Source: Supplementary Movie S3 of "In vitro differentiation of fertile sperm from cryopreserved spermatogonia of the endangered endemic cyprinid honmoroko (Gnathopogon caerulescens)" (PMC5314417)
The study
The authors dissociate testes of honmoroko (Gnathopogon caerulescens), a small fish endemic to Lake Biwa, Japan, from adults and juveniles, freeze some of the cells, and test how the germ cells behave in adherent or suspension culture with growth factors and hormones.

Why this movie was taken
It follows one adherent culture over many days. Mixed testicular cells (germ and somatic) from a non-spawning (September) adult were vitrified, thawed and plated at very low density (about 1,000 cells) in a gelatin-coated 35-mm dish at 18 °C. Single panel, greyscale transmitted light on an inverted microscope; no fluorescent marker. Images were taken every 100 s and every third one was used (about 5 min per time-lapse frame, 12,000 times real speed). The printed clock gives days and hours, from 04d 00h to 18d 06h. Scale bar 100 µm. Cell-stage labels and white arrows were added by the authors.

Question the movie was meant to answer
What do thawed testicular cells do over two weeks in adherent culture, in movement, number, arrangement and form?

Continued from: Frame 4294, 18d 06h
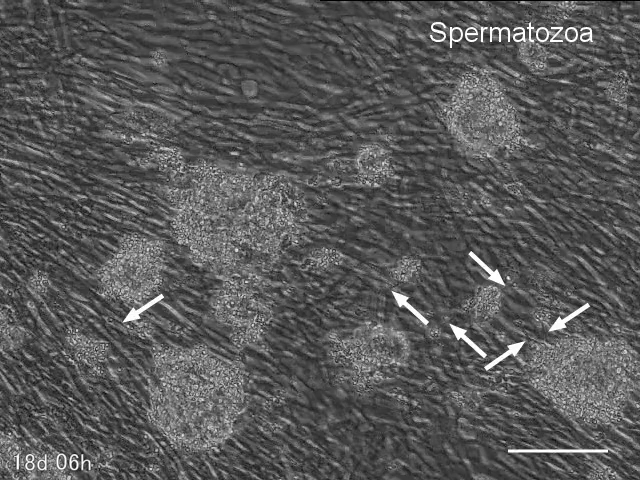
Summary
The culture behaves as two coupled populations, somatic cells that crawl, spread and align, and granular aggregates that cohere while being pulled apart. At 04d 00h a sparse colony holds spread somatic cells, rounded cells the authors mark as spermatogonia, and a few clumps of small refractile bodies. By 05d 15h cells crawl outward over bare gelatin, and a first group of smooth cells has already assembled. From days 7 to 10 many more thicker cells join into mobile groups that increasingly fill with refractile bodies, and cell cover rises from about a quarter of the field at 05d 15h to over three quarters at 10d 19h. From about 11d 20h spindle-shaped somatic cells align into streams, forming a nearly continuous sheet by day 14 whose local alignment keeps tightening to the end. At 13d 05h the authors label the aggregates spermatocytes. Until 18d 06h these repeatedly fuse, spread, split and round up, probably through a shifting balance of cell–cell adhesion, cortical tension and somatic traction. The culture ends with compact domes on somatic streams and six spots labelled spermatozoa. If the labels hold, germ cells differentiated without a recognisable Sertoli-walled cyst.

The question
The movie answers this partly. It clearly shows movement and arrangement: thawed cells migrate (04d 00h to 05d 15h), gather into aggregates (10d 19h), and form an aligned somatic sheet beneath aggregates that keep exchanging members (14d 14h, 16d 08h, 18d 06h). Cell cover and cell mass clearly increase, so proliferation is very likely, but immigration contributes and I resolved no division. Form changes from separate rounded cells to crowded small bodies, in keeping with the authors' sequence of spermatogonia, spermatocytes and spermatozoa. However, no meiotic chromosomes or flagella are visible, and only one of the six final arrows points to a body I could distinguish, which stays almost in place for three hours. Differentiation is therefore suggested, not demonstrated, by this movie alone.

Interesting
1. Aggregates alternately spread and round up, ending as smooth domes (16d 17h, 18d 06h). This resembles tissue dewetting, with cohesion and substrate adhesion closely matched. I am confident of the behaviour, but not the mechanism. Inhibiting myosin II or blocking cadherins should shift the balance; labelling Vasa and a Sertoli marker would show which cells contract.

2. Somatic spindles form streams and fans, one converging near the uppermost aggregate (16d 08h) and later disrupted, while spindles elsewhere stay closely parallel. Aggregates may organise alignment, or alignment defects may trap aggregates. The pattern is clear; causality is uncertain, since the fan persisted after the aggregate retracted. Orientation mapping, traction microscopy and aggregate removal would test this.

3. Sperm are labelled only five days after spermatocytes. Fish spermatogenesis is short and runs faster in warmer water (PMC7720927), so five days at 18 °C seems quick if the outlined cells had only just entered meiosis. They may have been advanced already, or some may be carry-over: refractile clumps existed at 04d 00h. My confidence is low. EdU pulse-chase, Sycp3 staining and DNA content would distinguish these.

